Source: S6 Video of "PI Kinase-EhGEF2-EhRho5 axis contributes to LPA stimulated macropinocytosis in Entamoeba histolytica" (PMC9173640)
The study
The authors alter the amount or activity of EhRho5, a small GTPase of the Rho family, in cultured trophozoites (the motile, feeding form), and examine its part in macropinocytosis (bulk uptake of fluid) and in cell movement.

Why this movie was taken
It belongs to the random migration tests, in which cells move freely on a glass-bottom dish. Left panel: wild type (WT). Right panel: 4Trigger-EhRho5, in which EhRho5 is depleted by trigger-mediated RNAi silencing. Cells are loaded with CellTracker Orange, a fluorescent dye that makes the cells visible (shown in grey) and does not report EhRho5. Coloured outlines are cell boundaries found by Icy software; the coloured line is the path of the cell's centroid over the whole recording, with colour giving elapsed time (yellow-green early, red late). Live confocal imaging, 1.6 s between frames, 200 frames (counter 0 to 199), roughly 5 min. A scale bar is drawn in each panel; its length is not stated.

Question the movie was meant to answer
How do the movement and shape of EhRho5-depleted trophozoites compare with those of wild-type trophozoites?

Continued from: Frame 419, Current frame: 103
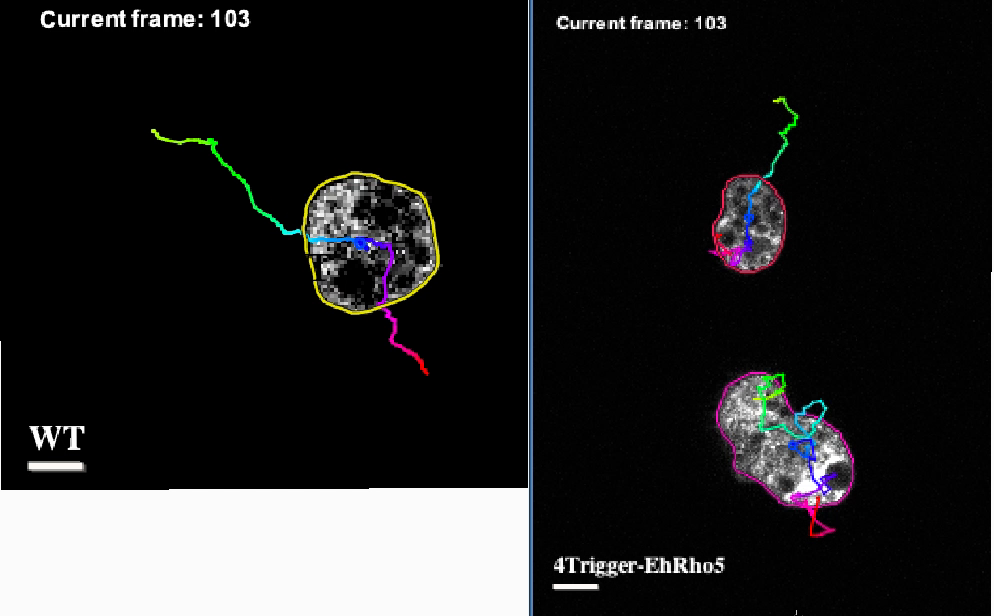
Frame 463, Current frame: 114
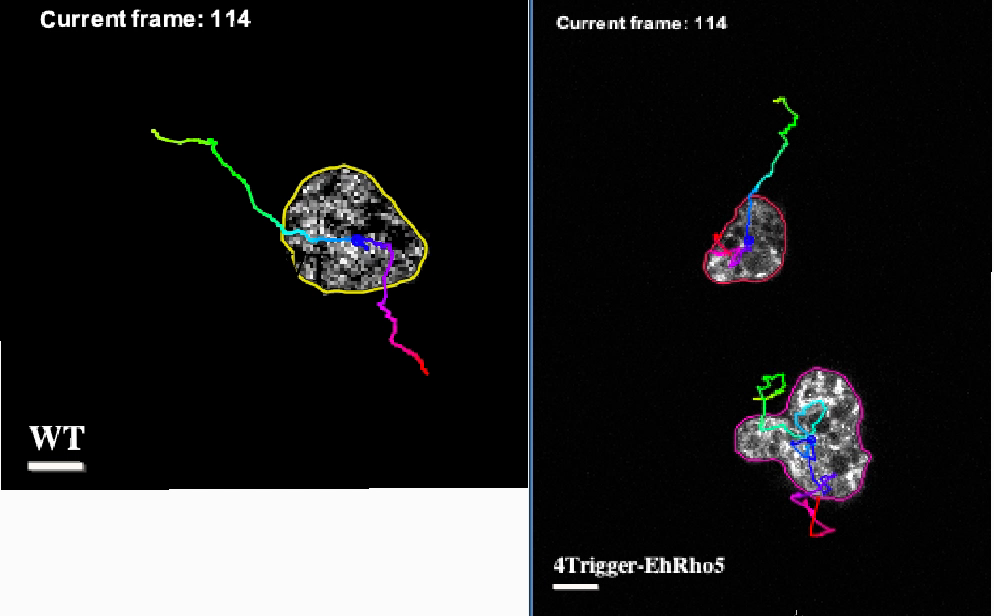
The wild-type trophozoite now loses its heading too, so brief polarity conflict is not peculiar to EhRho5 silencing. It stays round until about clock frame 108, then bulges at its trailing side and at an opposite corner. Between clock frames 112 and 114 that corner withdraws and the outline slips back about half a scale bar. The large dark compartment and the rest of the internal pattern change in the same step, so a shift in the optical section probably adds to the apparent slip, and the lost compartment does not show emptying.

The lower silenced cell broadens its surge on one side by about clock frame 104 and its bright crescent disperses by 108. A notch stays open on the other side, leaving a bean-shaped body rather than a lasting front. After some 6 s of little change, the body shifts nearly half a scale bar sideways between clock frames 112 and 114. A necked lobe then stands where the old edge was, either a rear still stuck to the glass or a new bleb.

The upper silenced cell tapers behind, then pushes a bright granular lobe toward its coming path by clock frame 110 and keeps it.

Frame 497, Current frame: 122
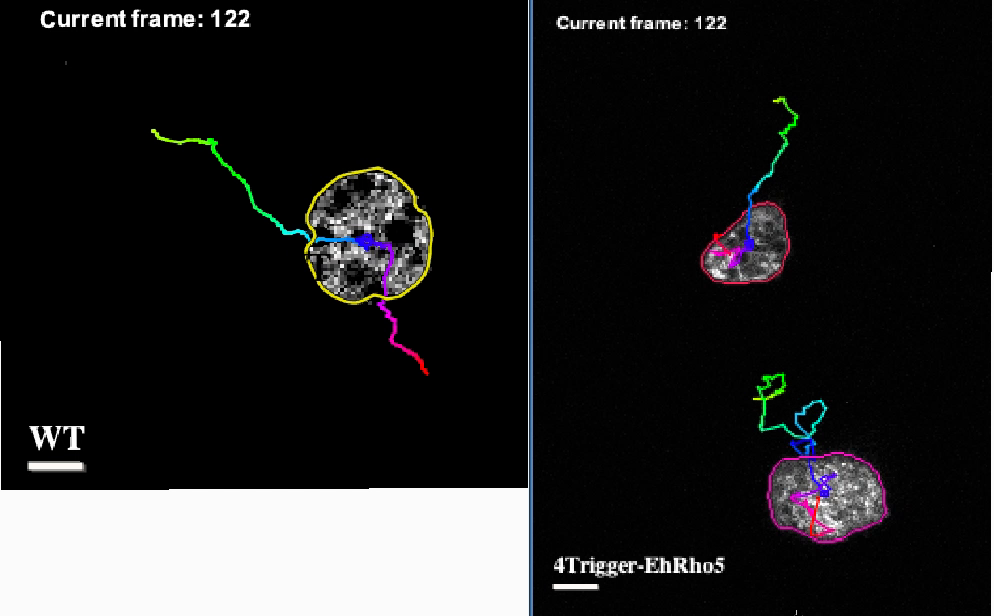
The lower EhRho5-silenced cell settles its competing protrusions and advances along its coming path. Within 1.6 s the upper part of its body collapses, leaving a haze where it stood, and the necked lobe swells with bright cytoplasm; by clock frame 116 that lobe rivals the body. It was therefore probably a new protrusion filled under pressure rather than a stuck rear, although some of the lost upper body may have left the optical plane. Its dominance is brief: by clock frame 118 both halves have merged. The rear edge then draws in, mostly between clock frames 119 and 122, leaving a broad, smooth cell. The centroid has moved about 1.4 scale bars in roughly 13 s, so depletion again spares fast translocation.

The upper silenced cell keeps its bright granular lobe toward its coming path but hardly moves, holding polarity without advancing.

The wild-type cell rounds and regains about a third of a scale bar. Large dark compartments are visible again, supporting a focal-plane explanation for the earlier loss. Notches open and shift around its edge beside them, either macropinocytic cups or edge vacuoles excluded by the outline; no uptake is shown.

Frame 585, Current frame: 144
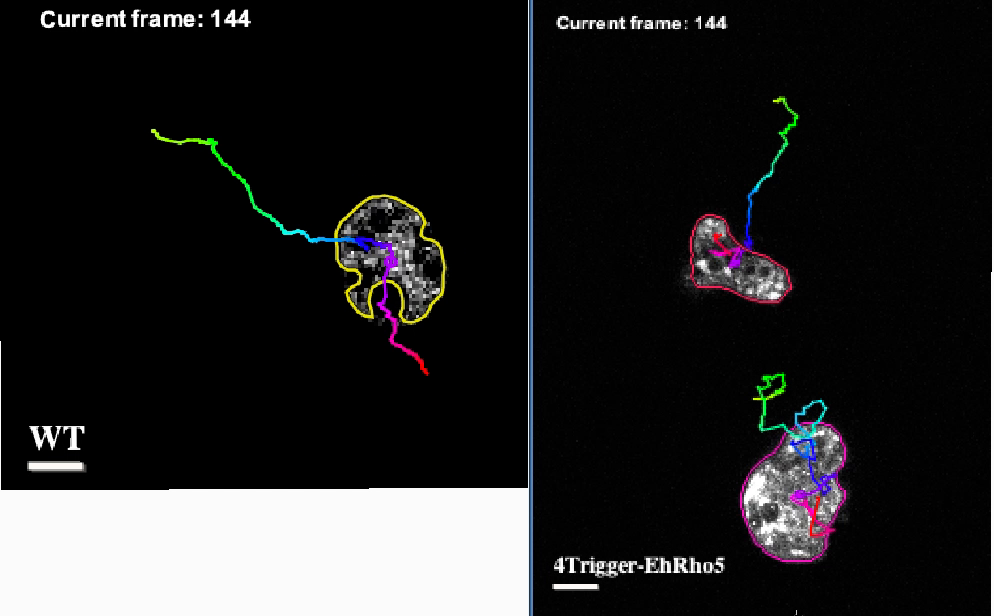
The lower EhRho5-silenced cell again loses its heading. By clock frame 126 its body has shifted back about half a scale bar, with an organelle-poor zone spreading on one flank; bright cytoplasm fills this zone by 129, as expected if pressure drives flow into a newly weakened cortex. By 133 a lobe swells back toward its coming path, with a dim cap, probably a bleb, at its tip. The cell broadens around that lobe by 137, then draws in one flank, leaving a narrow upper lobe and a modest net sideways shift.

The upper silenced cell rounds by 129 and by 133 extends a granular lobe away from its coming path. Vacuoles later enter it as the opposite arm narrows, leaving a bent, two-ended cell with little progress. The stable polarity I described has therefore failed.

The wild-type cell creeps about half a scale bar along its path. From 138 its outline bends around a deep pocket at the leading side. A dark compartment already sat there, inside the edge, at 132–137, and a thin rim of dye still crosses the pocket's mouth, so this is probably an edge vacuole rather than a newly opened macropinocytic cup. The wild-type dye has faded to less than half its starting level, so the outline cuts off thin margins more easily.

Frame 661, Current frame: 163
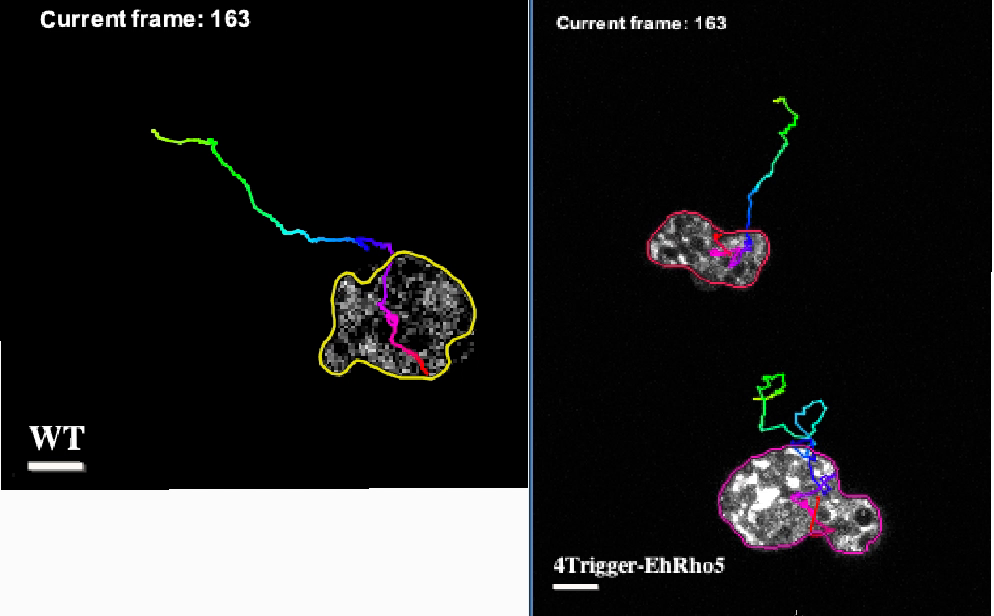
The lower EhRho5-silenced cell abandons its narrow upper lobe, then breaks polarity again. The lobe widens into the body by clock frame 150, and the cell rounds and hardly moves for about 19 s. Bright cytoplasm stays in scattered patches that mark no front. Then in one 1.6 s step, between 162 and 163, a large lobe carrying a dark vacuole shoots out through a narrow neck, probably cytoplasm forced through a locally weakened cortex. It forms near the flank where faint caps had shown at 144–149.

The upper silenced cell stays two-ended until about 152, then necks at its middle as one lobe swells and later holds a large vacuole. In a single step at 161–162 the opposite arm swells and the cell shifts that way by over half a scale bar, so neither end dominates for long.

The wild-type cell advances about one scale bar, mostly by 153, keeping its heading. Dim cytoplasm beyond the pocket's mouth thickens at 145–148 and the outline encloses it by 149, which fits a thin-walled edge vacuole and a dim margin filling in; no uptake is shown. From 154 faint material gathers beyond one flank and becomes a knob, probably a small new protrusion.

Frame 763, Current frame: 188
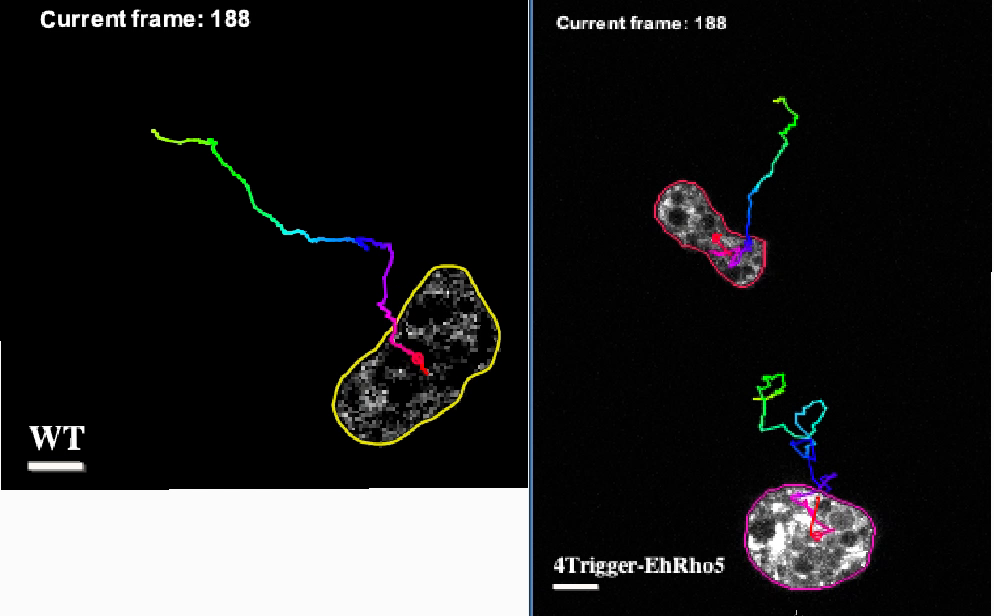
The lower EhRho5-silenced cell carries its surge through, then loses it. By clock frame 164 the necked lobe has already swollen to rival the old body; by 171 the cell has gathered backward, with bright cytoplasm at its opposite edge, and by 175 it has moved forward again by nearly a scale bar, mostly in one 1.6 s step as its rear lobe vanishes. It then only changes shape, broadening and rounding, probably because contraction is not anchored to one rear.

The upper silenced cell's far arm narrows, then is only a blurred haze outside the outline from 171, sharpening again at 177–180 as a granular lobe. It probably rose out of the optical plane, though retraction and regrowth is possible. By 188 vacuoles fill this lobe and the old body has shrunk, so cytoplasm has been transferred; the track misses part of this.

The wild-type cell enlarges its lower flank knob into a broad lobe by 171, stretching across its direction of travel. It moves about 0.8 scale bar, mostly by 175, then continues at roughly half that pace, so lying elongated and broadside slows it without turning it back.

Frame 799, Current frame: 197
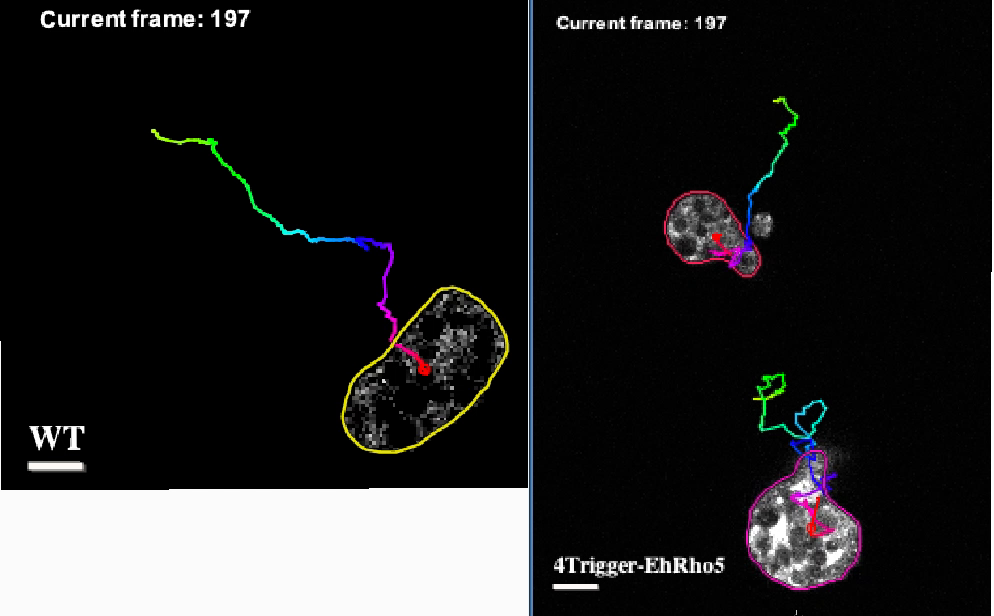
The lower EhRho5-silenced cell ends as it has behaved throughout: after some 11 s of rounded near-standstill, it throws a protrusion back over ground it has already crossed. Faint haze gathers outside its rear edge at 194–196, then by 197 a necked lobe holds granular cytoplasm, with very bright cytoplasm at its base. This sequence fits pressure-driven blebbing that begins partly out of the optical plane.

The upper silenced cell drains its old body to a small knob, mostly by 192, as the far lobe rounds up with the vacuoles. A separate granular disc appears beside the neck as a faint blur at 195 and sharpens by 197. Coming into focus over about 3 s like this, it is probably a new protrusion joined above or below the plane, though a pinched-off fragment is possible.

The wild-type cell creeps a quarter to a third of a scale bar along its heading while lying broadside to it, so its elongated shape has not cost it its direction. Overall, silencing spares protrusion and fast displacement but may weaken persistence; three cells cannot establish this.

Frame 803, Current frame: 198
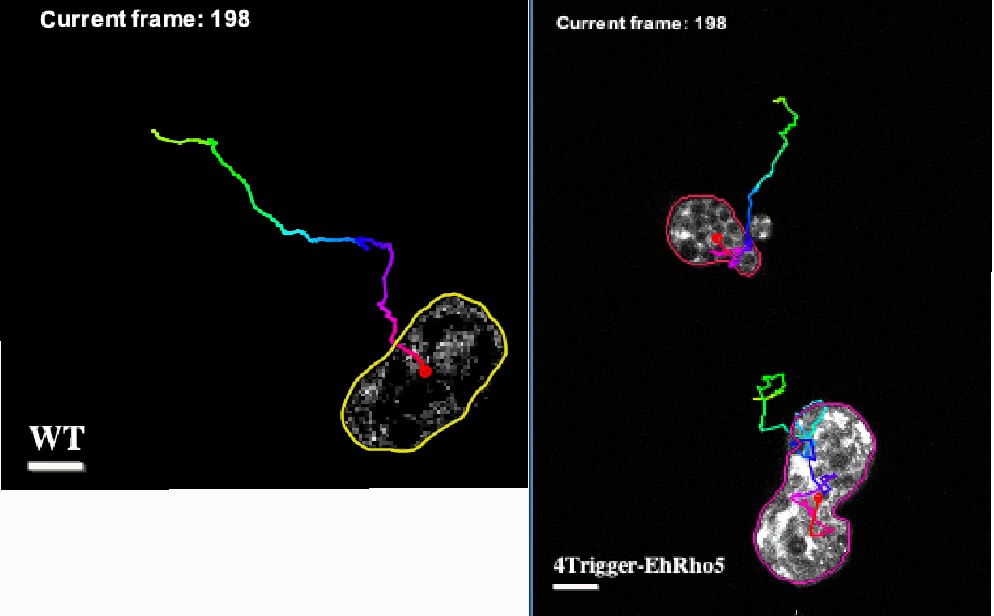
The lower EhRho5-silenced cell empties much of its body backward into the new lobe in a single 1.6 s step, confirming that the necked protrusion was a major one. The lobe's tip advances about one scale bar and the lobe swells to rival the shrinking old body, pulling the centroid back by over half a scale bar. Vacuoles and granules already fill it, with bright cytoplasm at the neck and along its outer edge. This is probably bulk flow driven by contraction of the old body through a weakened cortex. The cell's visible cross-section also grows, and the lobe occupies the site of the earlier haze, so some cytoplasm probably entered from outside the optical plane, which would exaggerate the apparent speed.

The upper silenced cell rounds its main body slightly. Its separate granular disc persists without a visible connection, so out-of-plane protrusion and fragment both remain possible. The wild-type cell narrows slightly at its middle but hardly moves.

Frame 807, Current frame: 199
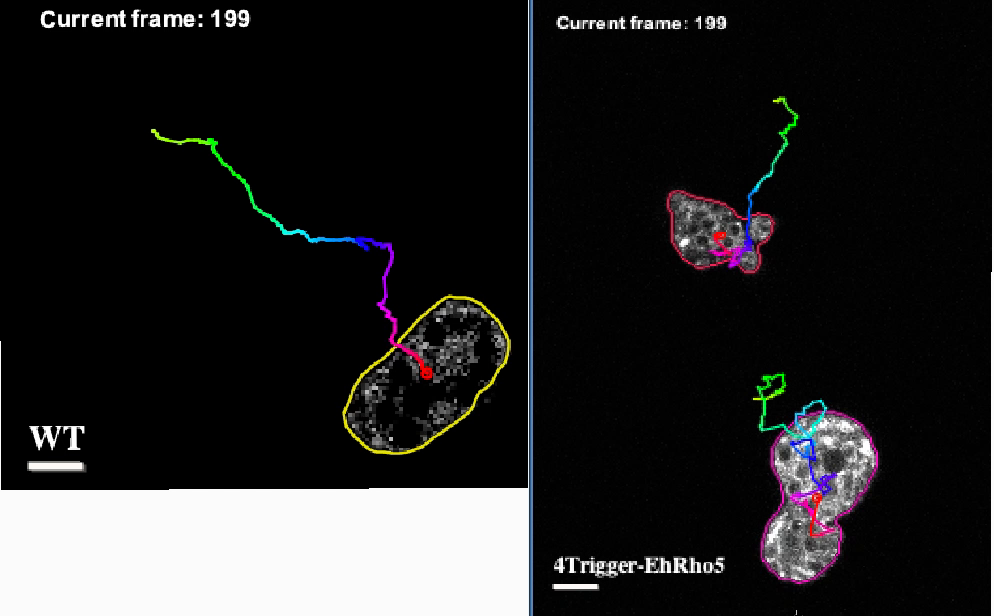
The lower EhRho5-silenced cell keeps shifting its contents into the backward lobe. In 1.6 s the lobe broadens into a round body and its notched flank fills. The old body narrows and the large vacuole in it is no longer visible, either carried across or moved out of the optical plane. The bright cytoplasm at the neck disperses, as expected if it is mixing into the lobe. The lobe's tip recedes slightly and the centroid barely moves, so the fast surge has given way to redistribution, probably as pressure equalises.

The upper silenced cell's granular disc now lies against the main body inside one outline. This favours an out-of-plane protrusion over the fragment I had kept open, though contact alone does not prove continuity. A blunt corner also juts from the opposite side, so the cell ends with several competing protrusions.

The wild-type cell fills its slight waist and barely moves. The recording thus ends with silenced cells still deforming vigorously, consistent with weakened persistence rather than lost motility.

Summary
Trophozoites crawl by pushing cytoplasm into protrusions and drawing in the opposite end, and steady travel requires one front to win. In other work on glass, Entamoeba moves by blebs and pseudopods filled along internal pressure gradients [PMC11302856]. The fast steps, organelle-poor caps and necked lobes here fit that, though actin and myosin were unlabelled. The wild-type cell repeatedly bulged ahead and drew in its rear, pausing around frames 19–29 and 57–73, slipping back around 112–114 and slowing after 175, yet it largely kept its course.

The upper EhRho5-silenced cell moved fairly straight, with pauses, until about frame 122. It then became bent and two-ended (133–144), shifted cytoplasm between arms, and ended with several small protrusions.

The lower silenced cell kept changing fronts: it reversed at 19–22, surged at 59–61, backtracked by 73, shot out a lobe at 84–85 and surged backward at 102–103. It advanced again by 122, then threw much of its body backward at 197–199. Its machinery was vigorous but its polarity unstable.

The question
The movie answers this partly. EhRho5-silenced cells still protrude, polarise and translocate quickly (frames 59–61, 84–85, 119–122), but their fronts last less reliably. Net displacement is about 6.8 scale bars for wild type, against 3.4 and 2.5 for the upper and lower silenced cells. Sampled every 16 s, their paths are about 8.7, 6.4 and 10.4 bars, so net displacement is roughly 0.8, 0.5 and 0.25 of the path. The lower cell therefore lost direction rather than motion, although changes of shape and optical section inflate its path. Ratios of net displacement to path do not depend on the scale bars; the distances compare only if the bars represent equal lengths.

Wild type also pauses, slips back and forms side lobes (48, 114, 171), and the upper silenced cell travels directionally for over half the recording. In the companion migration movie, the GFP vector control also throws necked lobes and zigzags, ending under two of its scale bars from its start. Necked shapes and poor persistence therefore occur without silencing, and three cells cannot establish an effect. Silencing another Entamoeba Rho GTPase, EhRacM, did reduce net distance and straightness without reducing total distance [PMC11560011], so weakened persistence is a plausible effect to test.

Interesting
Silenced cells transfer cytoplasm through narrow necks into new lobes (frames 19–22, 163, 197–199). Poorly coordinated cortical tension could cause this. I am confident of the transfer but not of its cause or true speed, because blurred haze precedes some lobes (102, 194–196) and so material enters from out of plane. Fast volumetric imaging with actin and myosin markers, plus myosin inhibition, would test it.

The wild-type outline bends around a deep pocket at the leading side at 138–148. A dark compartment lay at that site beforehand and dye persists beyond its mouth, so an edge vacuole is likelier than a macropinocytic cup. The wild-type dye also fades to about a quarter by the end while the silenced cells stay bright, which makes its late notches less trustworthy. Fluid-phase dextran with a membrane marker would show whether outside fluid is enclosed.

The lower silenced cell packs bright cytoplasm into crescents that sometimes lead (64, 89) and sometimes do not (93–102). They may be organelle-poor or thicker regions, or dye-rich material; confidence is low. A second, inert volume dye, imaged in three dimensions with organelle markers, would separate these.

